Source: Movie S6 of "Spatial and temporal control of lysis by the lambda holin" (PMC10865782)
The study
The authors use time-lapse microscopy of E. coli carrying phage lambda to ask how the phage lysis proteins act on the cell envelope: the holin S105 (inner membrane), the endolysin R (peptidoglycan) and the spanins Rz/Rz1 (outer membrane).

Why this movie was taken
It follows the holin in living cells. The host is E. coli K-12 MG1655 lacIq ΔlacY with a heat-inducible λ900 Sam7 prophage, which lacks its own holin but has functional endolysin and spanin genes. A plasmid supplies S105-GFP from the late phage promoter. Cells were collected 49 min after thermal induction and imaged at 37 °C with a 100x objective. Single panel: green is S105-GFP, overlaid on grey phase contrast. The printed EGFP counter runs from 0 to 275 over 56 frames, about 5 per frame; the unit is not printed, and seconds is inferred. The phase counter is cut off. Scale bar 2 µm.

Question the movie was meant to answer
Where is the holin signal in the cell over time, and how does its distribution relate to any change in the cell's appearance?

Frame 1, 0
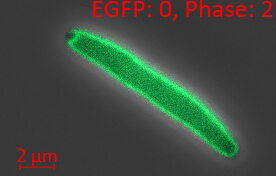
This E. coli cell is making phage lambda and approaching its programmed lysis. Heat induction 49 min ago started the prophage's lytic programme, and the late promoter now drives S105-GFP from the plasmid in place of the missing holin. From other work, holin accumulates harmlessly as mobile dimers in the inner membrane until, at a genetically set time, it abruptly clusters into large rafts that open micron-scale holes and collapse the membrane potential. Endolysin R, waiting in the cytoplasm, then escapes to cut peptidoglycan, and the spanins Rz/Rz1 disrupt the outer membrane. The movie tests whether holin redistribution comes before the cell's collapse.

At clock 0 the holin appears not to have triggered. S105-GFP outlines the envelope as a nearly continuous rim without large foci, as expected for protein spread through the inner membrane; the weaker interior signal probably comes largely from membrane above and below focus. The rod, about 11–12 µm long, keeps its shape, so its wall still bears load. At one pole the holin-marked membrane dips inward, leaving an unlabelled cap. The inner membrane has possibly pulled back from the wall there, as in plasmolysis, though a pre-existing polar feature could look similar.

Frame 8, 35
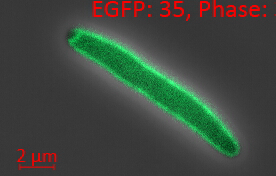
The holin has still not triggered. Over about 35 s, if the counter is in seconds, S105-GFP remains a nearly continuous rim along both flanks, and no focus appears and persists. The protein is therefore probably still mobile in the inner membrane, below the point at which it nucleates rafts, although clusters smaller than the optical resolution could be hidden in the rim. The rod keeps its length, width and slight curve, and its body stays phase-dense, so there is no sign that endolysin has begun to weaken the wall or that the cell has lost its contents.

The GFP signal fades slightly and gradually along the whole cell, which fits photobleaching better than holin loss or redistribution. The inward dip of the holin-marked membrane at one pole also persists with its unlabelled cap, so it is a stable feature over this interval rather than a retraction in progress. Its cause remains open.

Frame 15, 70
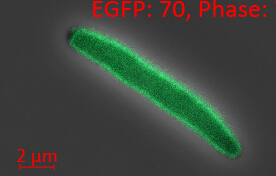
The cell still shows no clear holin triggering, but its inner membrane shifts abruptly at the end of the interval. Up to clock 65, S105-GFP keeps its nearly continuous rim and the bright inward dip, whose deepest part lies about 0.6 µm behind the tip. By clock 70, within a single step, the dip flattens, its bright signal goes, and the labelled membrane at the pole's centre lies about 0.1 µm nearer the end. In the same step the whole outline lengthens by about 1.5% and widens by a few percent, and the body becomes slightly paler in phase. A small gain of water, pressing the protoplast toward the pole, would explain all of these together.

The focus has drifted slightly and could contribute, but the rim keeps its contrast with the interior along both flanks, so focus alone is a weaker explanation. No large, discrete foci have appeared, as rafts would predict.

The rod stays phase-dense and unbroken, so the wall still holds and no bulk loss of contents is evident. The slow fading again fits photobleaching.

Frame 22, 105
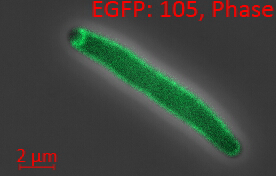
The inner membrane is withdrawing from the dipped pole again, past where it began, while the holin shows no clear sign of triggering. After the flattening of clock 70, the bright inward dip of S105-GFP returns gradually: its deepest part lies about 0.5 µm behind the tip at 75, 0.6 by 95 and 0.8 by 105. The outline also gives back the length it gained at 70 and becomes slightly narrower. Together these suggest that the protoplast swelled briefly and is now losing water, with its membrane pulling away at the pole. In other E. coli, water loss detaches the inner membrane mainly at the poles (PMC3325977).

The image comes back into focus between 95 and 100, which sharpens the rim and makes the dip crisper. The retreat starts before that step and continues after it, so focus exaggerates the change but probably does not create it.

Elsewhere S105-GFP stays nearly continuous, without the large, separate foci expected of rafts. The rod stays phase-dense and unbroken, so the wall still holds and bulk contents remain inside.

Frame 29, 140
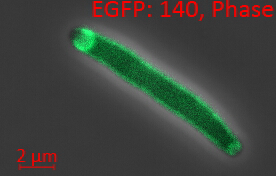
The protoplast is now retreating from both poles, and S105-GFP fills the space it leaves. At the dipped pole the labelled membrane moves from about 0.8 to 1.2 µm behind the tip by clock 140. The phase-dense cytoplasm retreats with it and the pole itself turns paler, so this is a real withdrawal and not only a change in the label. A smaller, weaker domain opens at the opposite pole from about 115. The outline meanwhile narrows and shortens slightly and the body darkens in phase, as expected if the cell is losing water and concentrating its contents. The flanks stay equally sharp, so focus drift does not explain it.

The domain at the dipped pole, about 1 µm across, becomes nearly twice as bright as the body. Excess inner membrane may be folding there as the protoplast shrinks, carrying holin with it, or holin may be collecting there. Without an inert membrane marker the two cannot be separated. Much of the dimming between the poles fits bleaching.

Holin leakage of ions could drive water loss, but nothing here reports it, and the rod stays intact and phase-dense.

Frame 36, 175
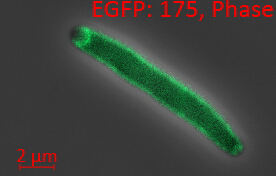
The protoplast re-expands abruptly into both poles and then begins to withdraw again, so the polar holin domain was reversible. At clock 145 the labelled membrane at the dipped pole lies about 1.3 µm behind the tip. By 150 the S105-GFP domain hollows to a bright arc, and by 160 the membrane is nearly straight, about 0.6 µm from the tip, with its extra signal gone. Phase-dense cytoplasm refills the pole at the same time. The outline lengthens by about 3% and widens by about 8%, and the body pales, as if water had entered. The opposite pole loses its domain too. From 165 the membrane dips inward again while the outline shrinks, and by 175 a bright cup and a smaller signal at the opposite pole have returned.

The flanks stay equally sharp throughout, so focus drift is unlikely to be the main cause. Polar signal appears when the protoplast shrinks and vanishes when it swells, which fits labelled membrane folding and unfolding. Loose holin assemblies that gather and disperse remain possible. What moves the water is not reported; a leaky inner membrane is one guess.

The rod stays phase-dense, so neither wall failure nor bulk leakage has followed.

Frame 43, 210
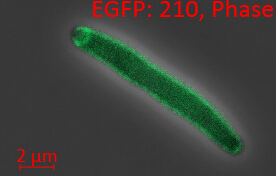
The protoplast withdraws from the dipped pole a second time, less deeply, and then stays there while the polar holin signal rises and falls. S105-GFP fills the cup by clock 180–185, when the labelled membrane lies about 1.05 µm behind the tip, stays strong to about 190–200, then thins by 210 to a weaker arc around a dimmer interior. The small signal at the opposite pole also fades into an ordinary rim.

After 185 the inward front moves less than 0.15 µm and the outline keeps nearly the same length, unlike the sudden re-expansion at 150–160. The paler pole slowly darkens again in phase as its signal thins. Folded membrane may be drawn gradually back into the protoplast, or holin may be dispersing from it. By 210 label also reaches nearer the pole's tip, making a ring-like outline that could be a closing pocket or a cup seen edge-on.

The flanks remain sharply labelled without large foci, though small rafts could be hidden. The rod stays phase-dense and unbroken, so endolysin and spanins have produced no visible failure.

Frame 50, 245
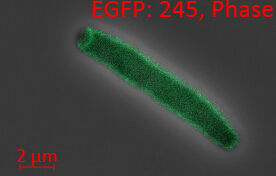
The cell's wall is probably yielding: the rod shortens and swells sideways, its first lasting mechanical change. From about clock 220 both poles move inward, faster after 235, and by 245 the outline is about 7% (0.8 µm) shorter than at 210. Over the same interval it widens by about 10%, and the holin-labelled flanks move apart by a similar fraction while staying sharp, so tilt or defocus is unlikely to explain it. The estimated volume rises by roughly 10–15%, and the body pales slightly in phase, as if water were entering. Falling turgor alone should narrow a rod. One that rounds up instead suggests that its peptidoglycan is being cut under pressure, so endolysin R has probably already escaped through holin holes, although neither protein's action is seen directly.

Holin still forms no large, lasting foci along the flanks. At the dipped pole, the ring-like S105-GFP outline persists to about 235, then fades to the brightness of the body, leaving a thin arc behind a dark cap. The pocket I thought might be closing at 210 did not form stably.

The body remains mostly phase-dense, so bulk contents are still inside.

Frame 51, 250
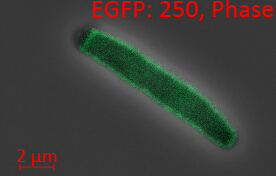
The inner membrane at the dipped pole is drawn flat within a single step as the rod keeps swelling. At clock 245 S105-GFP still lined the cap's sides and met an inward-curving cup. Now most of that lining is gone, and the labelled membrane crosses the cell as an almost flat plate, its centre slightly nearer the tip. The dark cap still extends beyond it in phase contrast, so the outer envelope has not collapsed there with the inner membrane. The same flattening came with swelling at 70 and 160, so pressure from an expanding protoplast, taking up slack membrane, is a likely cause. Separation from the side wall is also possible. The flanks stay sharp, so defocus is unlikely.

The opposite pole draws in by about 0.1 µm while this tip moves slightly outward, so length hardly changes in this step. The labelled flanks move a little farther apart and the body pales further, continuing the rounding that suggests a weakening wall.

Holin forms no large foci along the flanks, and the body remains mostly phase-dense, so lysis is not yet visible.

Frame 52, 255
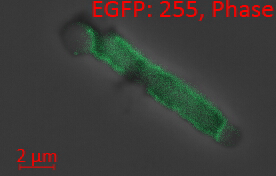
The cell lyses within this single step: the wall gives way at several sites and contents escape. The dipped pole swells into a rounded, nearly unlabelled bulge almost 2 µm across, and the opposite pole extrudes a smaller one. S105-GFP marks a band at the base of each, so most labelled inner membrane stays behind in the rod. One flank loses its holin rim over about 1.8 µm, where the body narrows and dark material, probably cytoplasm, protrudes. The phase halo weakens and much of the body pales, consistent with lost mass.

Holin must have triggered earlier, because R needs holes to leave the cytoplasm. R has probably cut enough peptidoglycan for residual pressure to burst the envelope, with the spanins presumably breaching the outer membrane. The step is too coarse to order these acts.

No large flank rafts preceded this failure. The shortening and widening up to 250 now look like the wall weakening under pressure before it broke. The rim gap marks torn or displaced membrane, not an individual holin pore.

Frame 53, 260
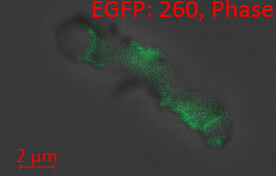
The cell's wall has now lost its load-bearing shape along most of its length, and the cytoplasm has largely emptied. The straight rod becomes a kinked, irregular ghost, narrowest near the flank that breached at 255. Its phase-dense body and surrounding halo fade almost to background, as expected when protein and ribosomes escape. Dark material, probably cytoplasm, lies farther out beside the breach. R has probably cut peptidoglycan widely, because a single tear would drain a rod without necessarily deforming it.

S105-GFP loses its continuous rim and heaps into uneven patches, with little left between the dipped pole and the main body. These patches most likely mark crumpled or fragmented inner membrane; appearing after the burst, they cannot be read as the triggering rafts.

At the dipped pole, the bulge grows to about 2.3 µm with a thin, mostly unlabelled boundary, possibly outer membrane, and holin still marks its base. The opposite bulge loses its roundness, and a labelled fragment now sits at its end.

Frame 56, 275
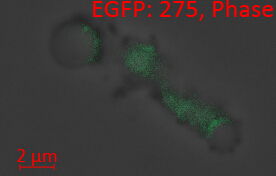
The ruptured envelope is now relaxing into membrane-bound remnants, slower than the burst itself. At the dipped pole, the bulge swells from about 2.3 to 2.9 µm and becomes a nearly complete sphere, the shape a membrane takes without a rigid wall. The labelled link to the body fades, so this remnant has probably separated, though a thin unlabelled tether could remain. The neighbouring body rounds up, its connection to the rest thinning.

S105-GFP stays in a cap on the sphere's body-facing side. Mobile holin in one continuous membrane should spread, so the cap is probably an inner-membrane remnant against outer membrane, or holin locked in assemblies. At the opposite pole, the bulge rounds again to about 1.7 µm, so its collapse at 260 was temporary; its labelled end fragment disappears.

GFP dims faster than before lysis, consistent with bleaching plus membrane dispersal or defocus. Overall, fluctuating polar holin preceded lysis, but no stable raft was resolved beforehand.

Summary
Lambda holin S105 accumulates in the inner membrane until it triggers and opens holes. Endolysin R then reaches and cuts peptidoglycan, and the spanins Rz/Rz1 disrupt the outer membrane.

From clock 0 to 65, S105-GFP lined the envelope almost continuously, while the inner membrane dipped inward at one pole. The cell then alternated between swelling and shrinking. It swelled slightly at 70, and from about 80 to 145 the protoplast withdrew from both poles, up to 1.3 µm at the dipped one, as labelled material filled the space. It re-expanded abruptly by 160, then withdrew again by 180. Phase contrast shows the cytoplasm moving too, and the flanks stayed equally sharp after 100, so focus drift is not the main cause.

From about 220 to 250 the rod became about 7% shorter and 10% wider, probably as endolysin weakened a wall still under pressure. Between 250 and 255 the wall failed at both poles and along one flank. By 260 the body was a phase-pale, kinked ghost, and by 275 one pole had become a sphere about 2.9 µm wide. Triggering and the separate acts of R and the spanins were not seen directly.

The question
This movie answers the question partly. Holin signal lay around the cell periphery until just before collapse (0–250), with strong but reversible brightening at the poles, mainly the dipped one (105–150 and 170–240). The polar signal appeared when the protoplast shrank and vanished when it swelled, so it may mark folded membrane as well as holin. No large, lasting foci appeared along the flanks. The label broke into uneven patches only with and after the burst (255–275), when the membrane itself was torn or crumpled.

The cell therefore lysed without a resolved raft beforehand, but its shape changed for about 30 clock units first. Small or brief rafts, or redistribution between frames, could have been missed, so the movie cannot time triggering or rule out raft formation.

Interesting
1. The protoplast withdrew from the poles and re-expanded before lysis. Another holin-GFP cell in the study (Movie S5) also swelled slightly, shrank as both poles brightened, then shortened and widened until it burst. Holin rafts are thought to leak ions (PMC9636201), so this could be an early sign of triggering. Moderately sure of the volume changes, unsure of the cause. Test: a periplasmic marker with a membrane-potential dye, in fixed focus, and a non-triggering holin mutant.

2. Polar signal reached nearly twice the body's brightness, then vanished within about 10–15 clock units. Folding and unfolding of labelled membrane fits its link to shrinkage; reversible holin assemblies remain possible. Moderate to low confidence. Test: z-stacks with an inert inner-membrane marker beside S105-GFP.

3. The final sphere has an area of about 26 µm², roughly half the original rod's envelope and far more than one pole. Outer membrane probably flowed in from the flanks, implying that it was incompletely disrupted or had resealed. Holin stayed on one side, so the two membranes may have separated. Moderate confidence. Test: label an outer-membrane protein or LPS, and compare with spanin-deleted prophage.

